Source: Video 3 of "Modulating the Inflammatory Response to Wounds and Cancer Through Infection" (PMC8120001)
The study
The authors image neutrophils and macrophages in living, anaesthetised zebrafish larvae, with automated detection and tracking, to test how bacterial infection affects their behaviour around wounds and early cancer (pre-neoplastic) cells.

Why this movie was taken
It examines otherwise healthy skin, with no wound or cancer cells, before the infection studies in cancerous larvae. Tg(lyz:DsRed;mpeg1:nls-Clover) larvae were injected into the caudal vein at 2 days post-fertilisation and filmed 2 days later (2 dpi, 4 dpf). Left column: control medium; right: E. coli (400–500 CFU, non-pathogenic). Top row: confocal images with neutrophils (whole cell, magenta) and macrophages (nuclei only, green) over a grey image of the larva, probably brightfield. Middle row: software outlines of neutrophils (magenta) with their tracks. Bottom row: outlines of macrophage nuclei (green) with their tracks. The meaning of the track colours is not stated. One frame every 2 min; printed clock 0 to 90 min. No scale bar.

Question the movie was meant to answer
Do the number and movement of neutrophils and macrophages in healthy skin differ between control-injected and systemically E. coli-injected larvae?

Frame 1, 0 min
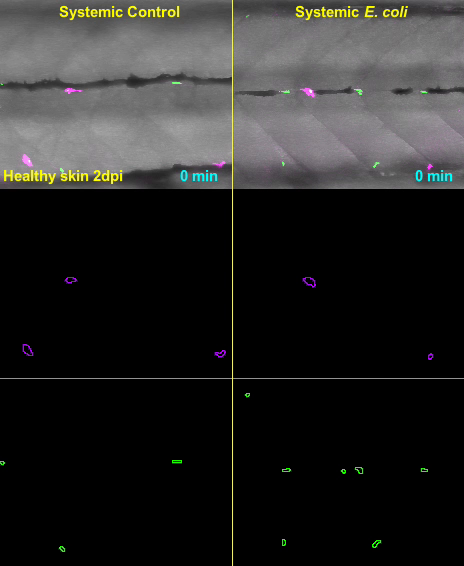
Each panel looks through the flank of a living 4-day larva, where skin covers segmented trunk muscle. Dark melanophores mark the lateral stripe along the midline, and oblique myosepta separating the muscle blocks are clear in the E. coli larva. In unwounded tissue, innate immune cells are normally sparse: macrophages survey locally and clear debris or microbes, while neutrophils are held mostly in haematopoietic tissue, with a few patrolling. Here lyz-driven DsRed fills neutrophils, so their shape can be read, whereas nuclear Clover shows only where each macrophage's nucleus is, hiding its protrusions.

The experiment asks whether bacteria injected into the blood two days earlier still alter leukocyte numbers or movement in distant, healthy skin. By now larvae have probably cleared much of this non-pathogenic dose, but cytokines or expanded myelopoiesis could outlast the bacteria.

Both larvae start with few leukocytes and no cluster suggesting a local attractant. The software outlines three neutrophils and three macrophage nuclei in the control, against two and seven after E. coli. Many lie along the midline stripe, some drawn out lengthwise, perhaps confined along the horizontal myoseptum, although pigment-cell autofluorescence could mimic some nuclei. One larva per condition cannot establish a macrophage increase, and motility is still unknown.

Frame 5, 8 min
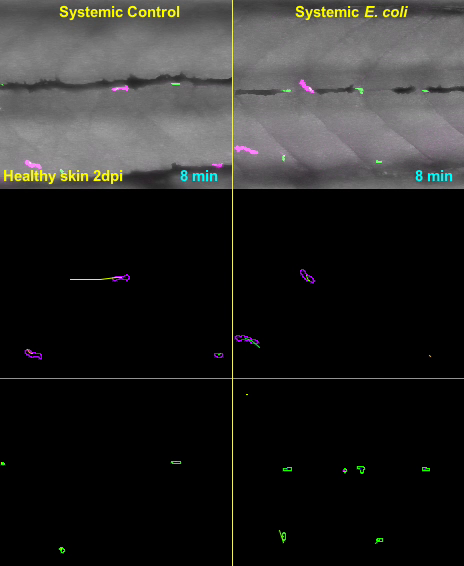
Neutrophils are patrolling, while most macrophage nuclei hold position. In the control, the midline neutrophil glides along the stripe for 6 minutes, covering about two-thirds of a muscle segment, probably tailward judging by the muscle chevrons, then slows. Its stretched body and nearly straight track support guidance along a tissue plane such as the horizontal myoseptum, with actin probably pushing the front and myosin contraction retracting the rear. The other two control neutrophils change shape but barely travel.

After E. coli, a neutrophil appears inside the ventral flank at 2 minutes, probably rising from deeper tissue or leaving a vessel. It lengthens, forks its front briefly at 6 and crawls dorsally and headward to the limit of the imaged area by 8. The midline neutrophil stays put until it extends dorsally at the end. One near the ventral edge disappears, so the outlined count remains two.

Midline macrophage nuclei are static in both larvae, fitting residents probing with unseen protrusions, or autofluorescence. A dorsal nucleus is lost, and one ventral track spans a detection gap, so its displacement is unreliable. No infection effect is clear yet.

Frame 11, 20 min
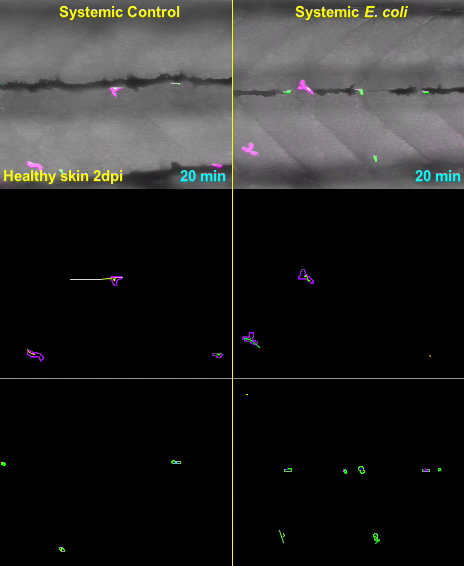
The patrolling neutrophils in both larvae have switched from travelling to probing on the spot. From about 12 minutes, the control midline neutrophil draws in its leading end and pushes a ventral arm off the stripe, becoming T-shaped while its track barely lengthens. After E. coli, the flank neutrophil lies against the headward limit of the imaged area until 14 minutes, its leading end probably out of view, then pulls back by 16 and sprouts dorsal lobes; the midline neutrophil becomes three-pronged by 20 minutes. Competing actin-rich protrusions probably pull against each other, so no single front wins. Without a strong chemoattractant gradient this is expected, and it occurs with or without bacteria.

One ventral macrophage nucleus fades by 16 minutes in the E. coli larva, perhaps leaving the imaged depth, while another shifts slightly dorsally and lengthens, a small sign of real movement. Midline "nuclei" remain fixed in both larvae. Some show signal in both channels, but so do the ventral macrophage and the brightest parts of neutrophils, so this does not mark them as autofluorescent. Iridophores are an unlikely source, because in larvae they are absent from the lateral stripe (PMC3711038). The apparent macrophage excess after infection therefore stays unresolved.

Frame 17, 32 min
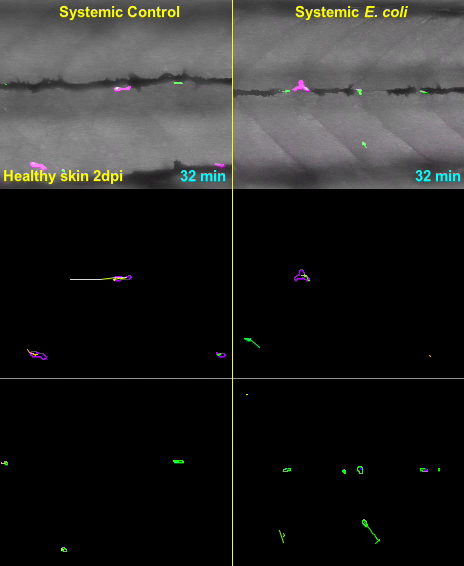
The neutrophils now diverge: one resolves its competing protrusions, one stays caught between them, and one leaves the imaged layer. The control midline neutrophil withdraws its ventral arm by 26 minutes and stretches along the stripe again, edging tailward. One front has probably won, and the tissue plane again favours movement along it. After E. coli, the midline neutrophil keeps three arms and barely travels. The flank neutrophil shrinks steadily from 24 minutes and is gone by 32, having faded inside the field. It probably dived deeper or entered a vessel; without lasting fragments, death is less likely. Another neutrophil only touches the tailward limit of the field at 22 minutes. This leaves one outlined neutrophil against three in the control.

The ventral macrophage in the E. coli larva is now truly migrating. Its nucleus moves dorsally and headward, roughly parallel to a myoseptum, elongating by 30 minutes, perhaps squeezed in a narrow space. The fixed midline "nuclei" do not share this behaviour, which fits either resident macrophages or autofluorescence. One mobile macrophage cannot establish an infection effect.

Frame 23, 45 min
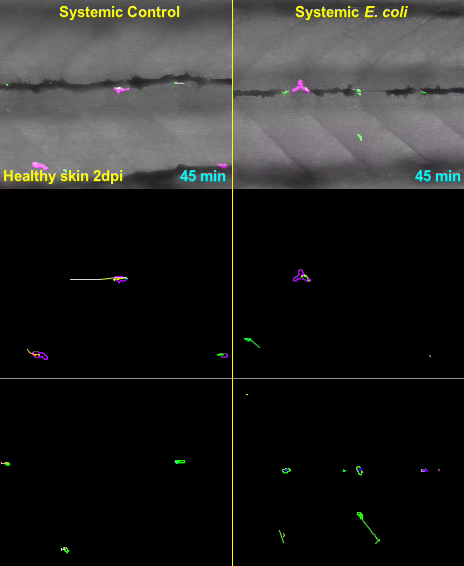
The control midline neutrophil falls back into indecision, so the winning front I inferred earlier lasted only minutes. It draws in its tailward end between 34 and 38 minutes as it pushes a ventral arm off the stripe again at 36, and holds that T shape until the arm shortens by 45, with almost no net travel. This second round of probing suggests that actin-rich fronts form and collapse spontaneously, with no gradient strong enough to stabilise one. After E. coli, the midline neutrophil keeps its three arms in place, probably because their pulls balance or they are anchored. Outlined neutrophils remain three against one, with no recruitment.

The ventral macrophage in the E. coli larva keeps moving dorsally and slightly headward. Its nucleus is long and narrow around 34–36 minutes, then slows markedly after about 38.

In the control, cells shift slightly tailward together with muscle and pigment, so this is drift of the larva rather than migration. The control midline "nucleus" keeps its shape and moves only with the tissue, as a quiescent resident or an autofluorescent structure would.

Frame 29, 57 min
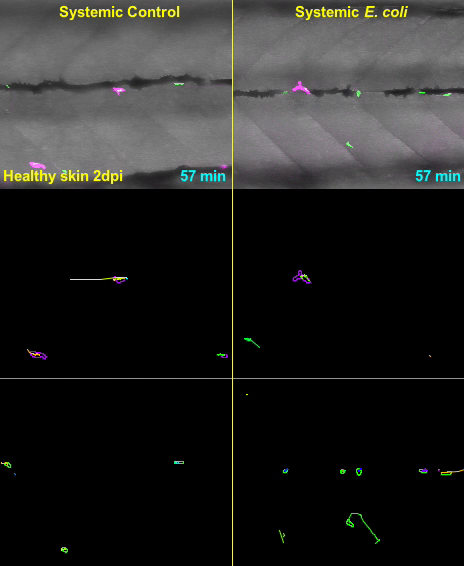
In the E. coli larva, the ventral macrophage reverses its dorsal course, and a second mobile macrophage enters the field. The first stalls until about 47 minutes. Its nucleus then swings headward, arches into a hook around 53, and heads ventrally by 55–57, so its track makes a U-turn. The bent nucleus was probably pulled around as a new actin-rich front took over, a sign of searching rather than steady attraction to one source.

The newcomer enters along the midline stripe from the tail side at 49, advances headward quickly until 53, then stalls with its nucleus drawn out along the stripe. This fits guidance along the horizontal myoseptum, and shows that not all macrophage signal there is static autofluorescence.

Neutrophils stay three against one and barely travel: the control midline cell shortens and regrows a small ventral arm, while the E. coli cell keeps three arms. Control macrophage nuclei remain almost fixed. Two mobile macrophages against none hints at greater motility after E. coli, but chance entry could explain it.

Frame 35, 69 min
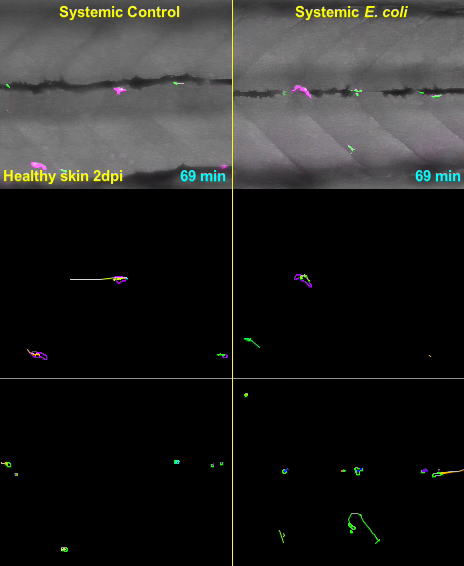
After E. coli, both mobile macrophages keep searching without a shared target. The midline newcomer retraces most of its entry, moving tailward until 63 minutes, then turns and advances headward by 69, slightly past its earlier stopping point and still along the stripe. This reversal fits front and rear switching within a plane that permits two directions. The ventral macrophage does not follow through on its turn: it edges only a little further ventrally while its nuclear signal becomes irregular, perhaps from squeezing or tilting out of focus.

One midline nucleus I treated as fixed becomes lobed from about 61 minutes, so it may be a living macrophage deforming in place rather than autofluorescence. A faint dorsal detection lost in the opening minutes also returns from 61.

The midline neutrophil simplifies its three-armed shape. Its dorsal arm is withdrawn by 63 minutes, leaving an arch, and by 69 the headward arm shortens as the tailward-ventral one lengthens, although the cell has not yet travelled. One axis is gaining over the others, probably because fewer fronts now compete.

Control neutrophils stay put. Two tiny, stationary macrophage detections appear there, too weak to count as recruitment.

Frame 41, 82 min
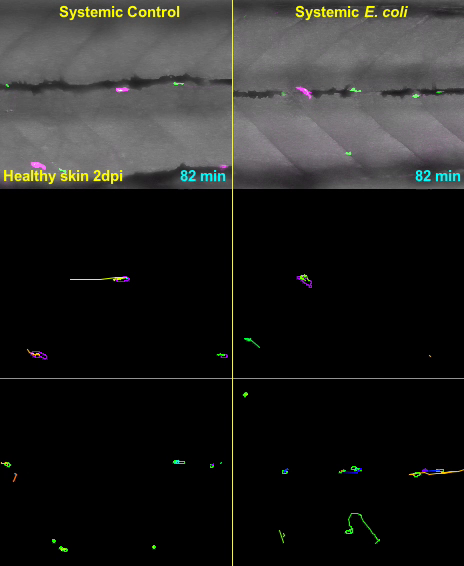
After E. coli, the midline macrophage finishes a long headward run and starts to turn, while the ventral one searches locally. The midline cell has covered about three-quarters of a muscle segment in 14 minutes when it stops at 77, its nucleus drawn out at 75 during the fastest step. Its nucleus then becomes compact, and it edges back tailward by 82. It meets another midline signal at 71–75 without arresting, which argues against strong attraction to that site. That signal is absent from its old place from 77, so it may have been a cell that moved or left focus. A spot then appears tailward on the stripe, where a faint detection had flickered before, so the track joining the two may be an identity swap.

The lobed midline nucleus loses its ventral lobe at 73 and lies along the stripe, strengthening the case for a living macrophage. The ventral macrophage's nucleus edges ventrally and rounds up.

In both larvae the midline neutrophil simplifies without really travelling. The E. coli cell retracts its headward arm, re-extends it at 77, then withdraws it again, leaving an oblique rod. The control cell loses its ventral arm and straightens along the stripe, so polarising into one axis needs no infection.

Neutrophils remain three against one. New control macrophage detections are tiny and stationary, so recruitment remains unsupported.

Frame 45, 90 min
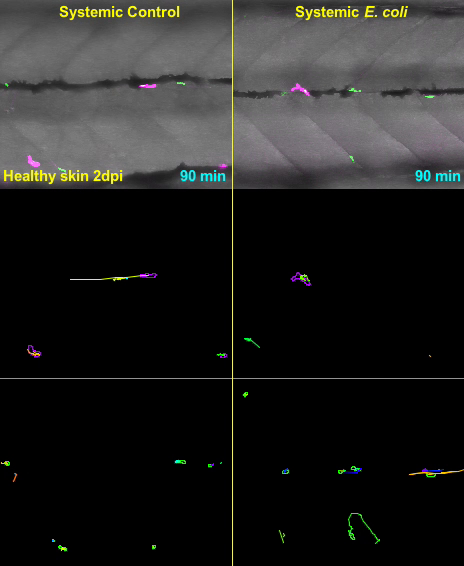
Polarising along one axis has turned into travel in the control: its midline neutrophil, straightened by 82 minutes, glides tailward along the stripe until 90, covering about 0.4 of a muscle segment in its first sustained run since the opening minutes. One actin-rich front has probably stabilised, with the rear contracting behind it. The control's headward ventral neutrophil bends and sends an arm dorsally. After E. coli, the midline neutrophil does the reverse, re-extending its headward arm by 84 and adding a short dorsal lobe, so it returns to probing in place.

The E. coli midline macrophage completes its reversal, moving tailward until 86, then lingers with a slightly drawn-out nucleus. A neighbouring signal fades at 84 and is gone by 86 where the cell arrives, so an identity swap is possible. The shuttling fits search within a plane rather than pursuit of a source. The ventral nucleus lengthens and slips ventrally, roughly parallel to a myoseptum.

Over 90 minutes, neither larva gathers leukocytes in healthy skin. Clearly mobile macrophages appear only after E. coli, while the longest neutrophil track is in the control; single larvae cannot separate infection effects from individual variation.

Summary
Healthy skin in both larvae remains under sparse surveillance, with no leukocyte cluster forming over 90 minutes. Neutrophils alternate between brief runs and long probing, probably because competing actin-rich fronts form and collapse without a stabilising gradient. The control midline neutrophil glides about two-thirds of a muscle segment along the stripe from 0 to 6 minutes, probes with little net travel until about 82, then runs on in the same, probably tailward, direction. After E. coli, the midline neutrophil stays put, becoming three-armed by 20 minutes, losing its dorsal arm by 63 and re-extending arms from 84. A flank neutrophil appears at 2 minutes, crawls dorsally and headward until 8, and fades by 32, probably leaving the imaged layer.

Control macrophage nuclei move little beyond tissue drift. After E. coli, one ventral macrophage migrates dorsally from about 20 minutes, slows after 38, then turns back ventrally around 53–57. Another enters along the midline at 49, backs up until 63, runs headward until 77 and returns tailward by 86. Some fixed midline signals may be autofluorescence, but one changes shape from 61 and another is lost from its place after the mobile macrophage reaches it, so some are probably cells.

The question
The movie answers partly, for this pair of larvae only. Neutrophils do not accumulate after E. coli: outlined counts go from three versus two (0 minutes) to three versus one (45 and 90), and the longest neutrophil track is in the control. Macrophage detections start at three versus seven, but by 90 they are about six in each, and doubtful midline signals and tiny control detections make either count unreliable. Only the E. coli larva here shows clearly migrating macrophages (32, 53, 75 and 86), hinting at greater motility. However, in the paper's companion healthy-skin movie (Movie 4), a macrophage in an uninfected control larva crosses the midline stripe within about 15 minutes, so such movement does not require bacteria. That movie's locally infected larva has skin crowded with macrophages, unlike either larva here. One larva per condition and no stated imaging depth or scale mean the movie cannot establish an infection effect or prove its absence.

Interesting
First, the control neutrophil and the E. coli midline macrophage both travel along the midline stripe, suggesting a shared guidance plane, perhaps the horizontal myoseptum. Confidence is moderate for the alignment and low for the structure. Labelling the myoseptum, vessels and lateral line nerve, or imaging mutants lacking the myoseptum, would test it.

Second, the control neutrophil resumes travel in its earlier direction after over an hour of probing. This could reflect polarity memory, a weak persistent cue or chance; confidence is low with one cell. In neutrophil-like cells in channels, myosin II activity limits reorientation by making a strong rear resist new signals (PMC8595366), but this cell reshaped repeatedly. Live actin, myosin and PI3K reporters across many neutrophils would show whether the old front or rear persists.

Third, the ventral macrophage's nucleus elongates while migrating and hooks during its U-turn. Tissue confinement or cytoskeletal pulling could bend it. The turn is clear in the track, but the cause is uncertain, since tilting could alter nuclear shape. A membrane reporter with fast z-stacks, plus myosin inhibition, could separate these explanations.

